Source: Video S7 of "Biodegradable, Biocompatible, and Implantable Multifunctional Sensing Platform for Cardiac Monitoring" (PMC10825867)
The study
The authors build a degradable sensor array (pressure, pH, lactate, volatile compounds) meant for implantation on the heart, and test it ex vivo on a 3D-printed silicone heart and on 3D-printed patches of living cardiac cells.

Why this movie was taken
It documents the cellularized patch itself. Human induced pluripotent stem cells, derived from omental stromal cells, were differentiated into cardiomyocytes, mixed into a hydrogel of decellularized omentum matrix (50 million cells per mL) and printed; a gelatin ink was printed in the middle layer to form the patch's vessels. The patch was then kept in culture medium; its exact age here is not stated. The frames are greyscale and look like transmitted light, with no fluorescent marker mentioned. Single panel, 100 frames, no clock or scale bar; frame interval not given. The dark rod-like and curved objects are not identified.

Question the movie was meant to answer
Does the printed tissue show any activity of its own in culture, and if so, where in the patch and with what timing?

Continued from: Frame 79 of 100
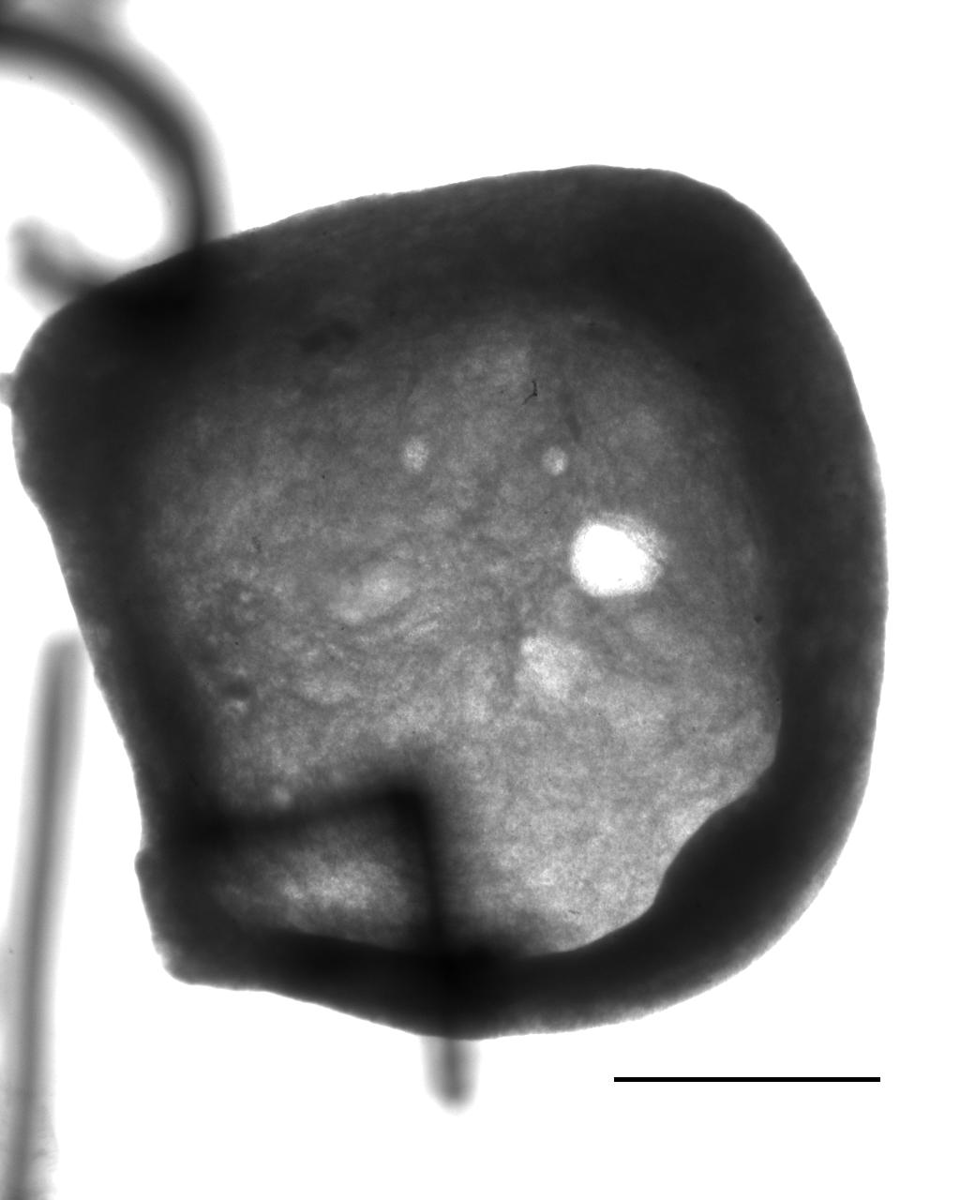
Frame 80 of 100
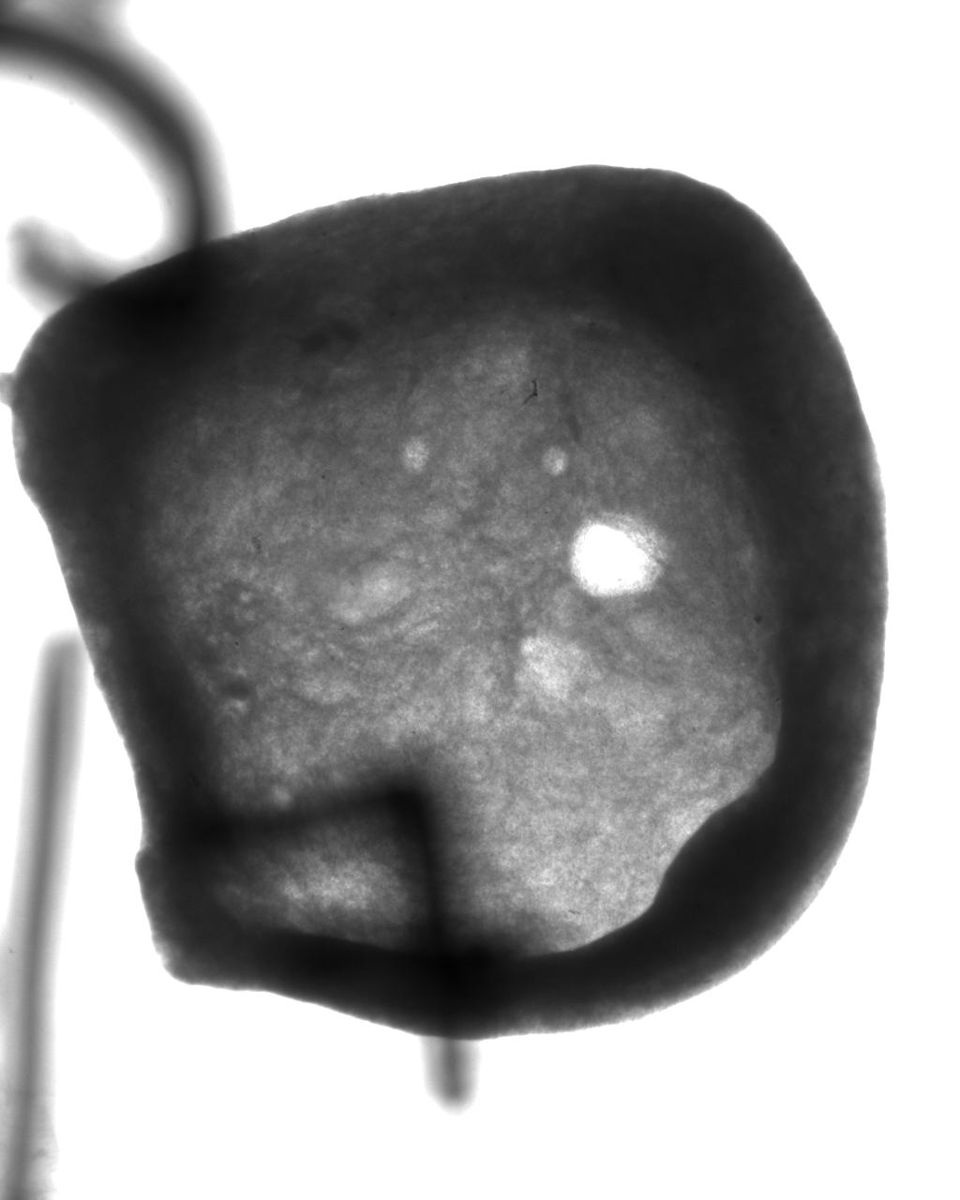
The central sheet is starting to contract again. Between these two frames the round gap's margin draws in, more than it varies while at rest, and this extends the hint seen one frame earlier. The bulge of the rim stays near its outward extreme and the corner by the angled rod keeps moving inward, so the gap is not simply being carried by a shift of the whole patch.

The sheet is therefore excitable after its missed beat. Its new contraction begins as the bulge nears its outward extreme, much as at the first closure and earlier in the rim's cycle than at the later ones. A longer rest would let the cells recover and shorten the delay, which fits conduction from the rim, though an irregular local pacemaker remains possible. The scale bar is gone and the tissue has kept its place.

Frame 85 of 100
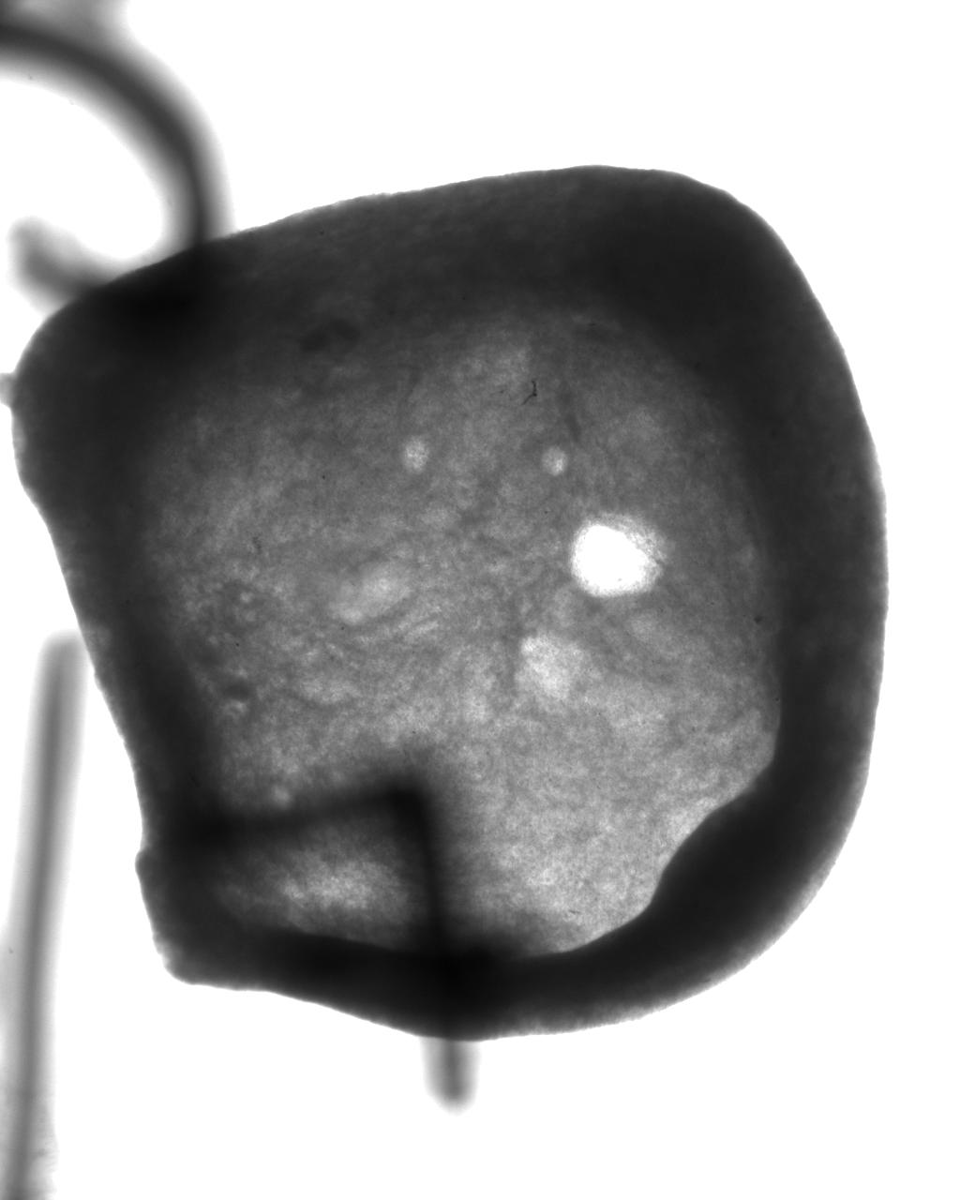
The central sheet contracts strongly after its missed beat while the rim starts another inward stroke at the bulge. The round gap is smallest at frame 82, about 2.6% below its open area, deeper than the closures before the pause, and it is reopening by frame 85. A longer rest could explain the stronger pull, because more cells recover and the sarcoplasmic reticulum has longer to refill with calcium.

The bulge moves in toward the sheet by about a quarter of a percent of the patch's width and is close to its extreme at frame 85. The corner by the angled rod is innermost near frame 83 and turns outward. Tissue around the gap shifts inward on nearly all sides, so this is local shortening of the sheet. Its return only near the rim's usual timing, after a skipped cycle, favours a faulty link to the rim over complete independence.

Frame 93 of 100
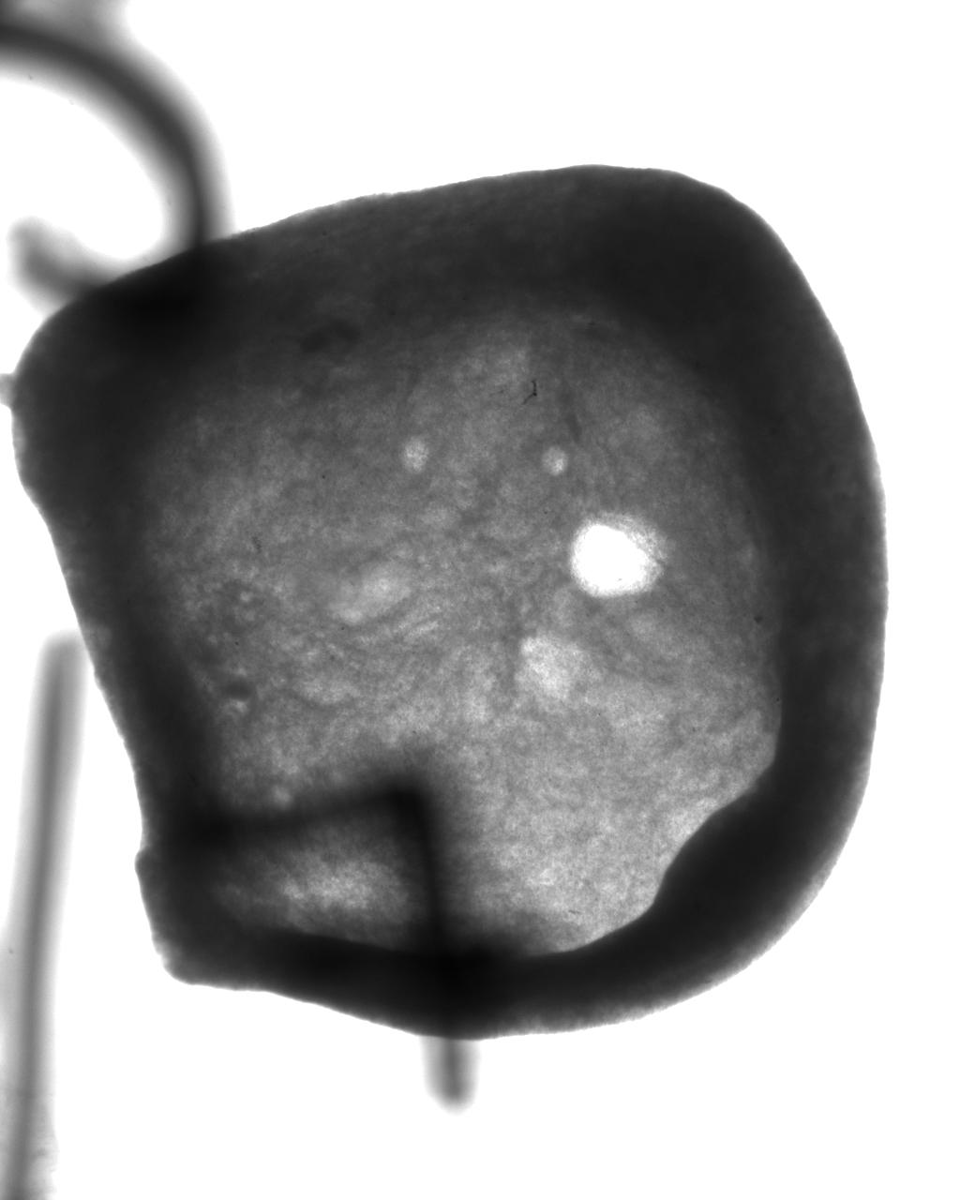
The rim completes another beat and the central sheet relaxes. The bulge reaches its sheet-side extreme at frame 86 and then moves steadily back out over about seven frames, arriving at its outward extreme at frame 93. The corner by the angled rod peaks outward near frame 88 to 89, again 4 to 5 frames ahead of the bulge.

The stroke in and the stroke out take similar times, which differs from a very brief twitch with a long pause. Continuous motion like this suits a wave that is always somewhere in the rim, so that each part is pulled by its neighbours when it is not contracting itself. The round gap returns to its open size by about frame 88 and stays there, so the sheet, unlike the rim, has a clear resting phase.

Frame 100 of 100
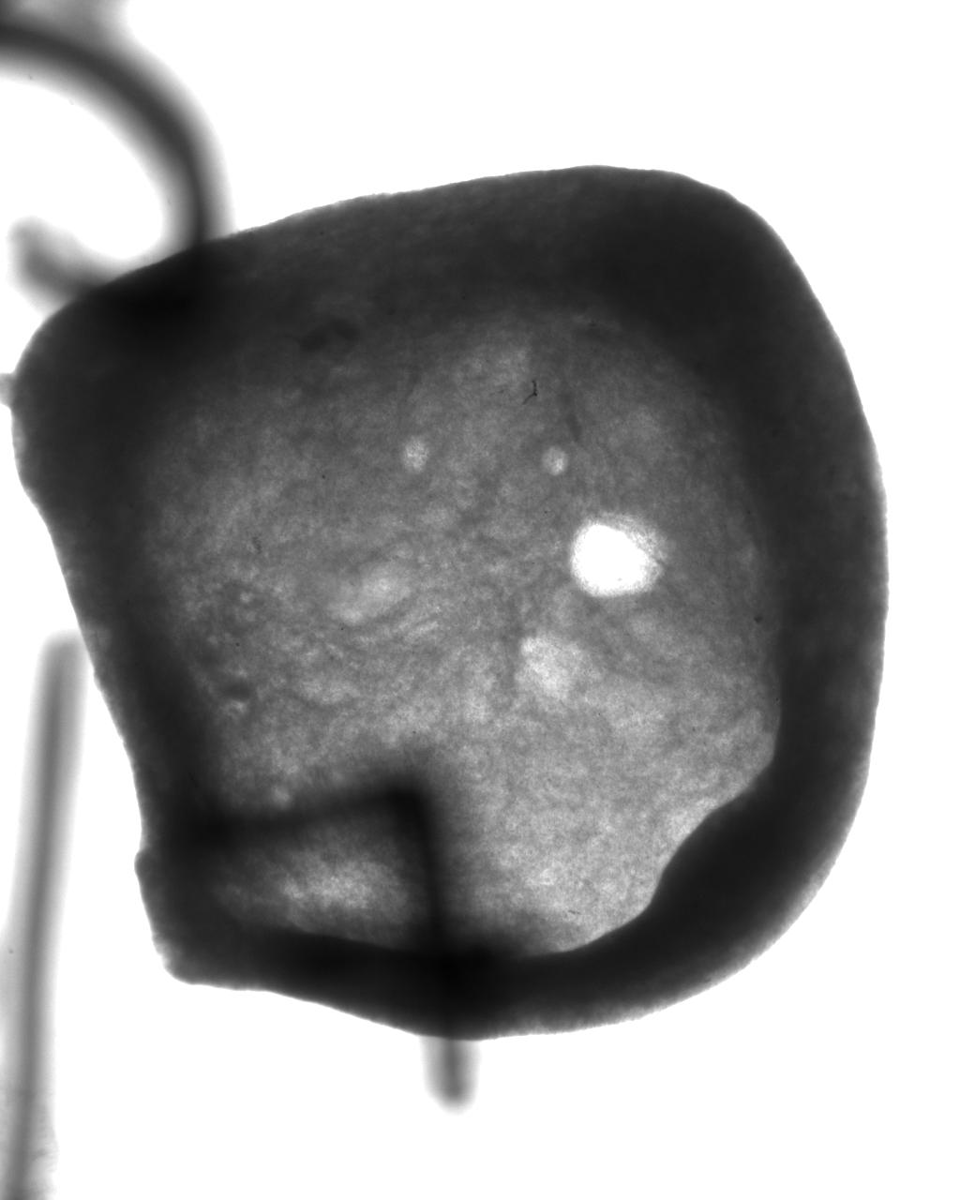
The rim ends the recording in mid-rhythm, and the central sheet misses another beat. The bulge moves in toward the sheet through frame 97 and on to frame 100, and the corner by the angled rod draws in to about frame 96 before turning out. The round gap stays open although the rim has moved on by more than a full cycle since its last closure.

Across the movie the rim has repeated its motion about seven times, once every 13.5 frames, while the sheet contracted five times, near frames 13, 30, 45, 58 and 82. The printed tissue is therefore spontaneously active, with a regular rim and a sheet that follows unreliably. Weak coupling between them is the likeliest cause, and two pacemakers the alternative; calcium or voltage imaging would show whether excitation crosses from rim to sheet on the missed beats.

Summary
The patch is engineered human heart muscle: stem-cell-derived cardiomyocytes in a matrix of decellularized omentum. In other preparations such cells fire without a pacemaker: calcium enters and is released from stores, myosin pulls on actin until calcium is pumped away, gap junctions join cells into one sheet, and the matrix carries the force. Here the tissue beats from the first frame to the last. The thick or dense rim moves in and out once every 13.5 frames, about seven times, by up to roughly 0.2% of the patch's width, small enough to miss by eye. The rods stay still and different parts of the rim move in different directions, so this is deformation of living tissue and not drift. The motion passes around the rim in a fixed order, with the corner by the angled rod reaching its outward extreme 4 to 5 frames before the bulge. The thin central sheet behaves differently: the round gap closes by 1.6 to 3% of its area near frames 13, 30, 45, 58 and 82, and stays open on the other two cycles. There is little progressive compaction. Frame 79 alone carries an unlabelled scale bar, and the beat runs smoothly through it.

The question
Yes, the printed tissue is spontaneously active. No stimulus is mentioned or visible. The activity is strongest and most regular in the rim, clearest at the bulge's inner edge and at the corner by the angled rod; it is weak in the middle of the sheet, where only the margin of the round gap contracts clearly. The rim's interval is steady at 13 to 14 frames. Local shrinkage peaks first in the rim between the curved rod and the far shoulder and beside the straight rod, then about 2 to 3 frames later near the corner by the angled rod, and about 5 frames later in the half that includes the bulge. The same order appears in both halves of the movie. This argues for a coupled rim, not scattered islands, but movement is an indirect guide to excitation, because a bending ring also carries its parts passively. The frame interval is unknown, so no rate in beats per minute can be given.

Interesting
First, the rim's motion is continuous and its timing advances mainly in one direction around the patch. A wave circulating in the ring could do this; so could a focus whose beat spreads slowly. In self-organized rings of similar cells, re-entrant waves run spontaneously without long rests between passes (PMC7070090), and circular re-entry was seen in ring-shaped engineered atrial tissue (PMC6946709). My confidence in the travelling sequence is fair, in re-entry low. Voltage mapping would settle it, as would cutting the ring or giving one strong pulse, which should stop a circulating wave but not a pacemaker.

Second, the sheet contracted later against the rim over the first few beats, grew weaker, skipped a beat, then returned earlier in the rim's cycle and stronger before missing again. This resembles conduction block of the Wenckebach type at a weak junction, but the second miss followed a single beat, so it is not a clean series, and a slow irregular pacemaker in the sheet is possible. In earlier printed omentum patches, calcium signals crossed the tissue at over 10 cm per second with only a short delay at a 300-micrometre vessel (PMC6548966). Pacing the rim at several rates while imaging calcium in the sheet would test this: block should lessen at slow rates.

Third, the rim blocks much more light than the centre and also moves most. Compacted or accumulated cells could explain both, but a curled edge could explain the darkness. Optical sections stained for nuclei and troponin would separate these. The round gap may be an opening left by the gelatin ink; perfusing fluorescent beads would show whether it joins a vessel.

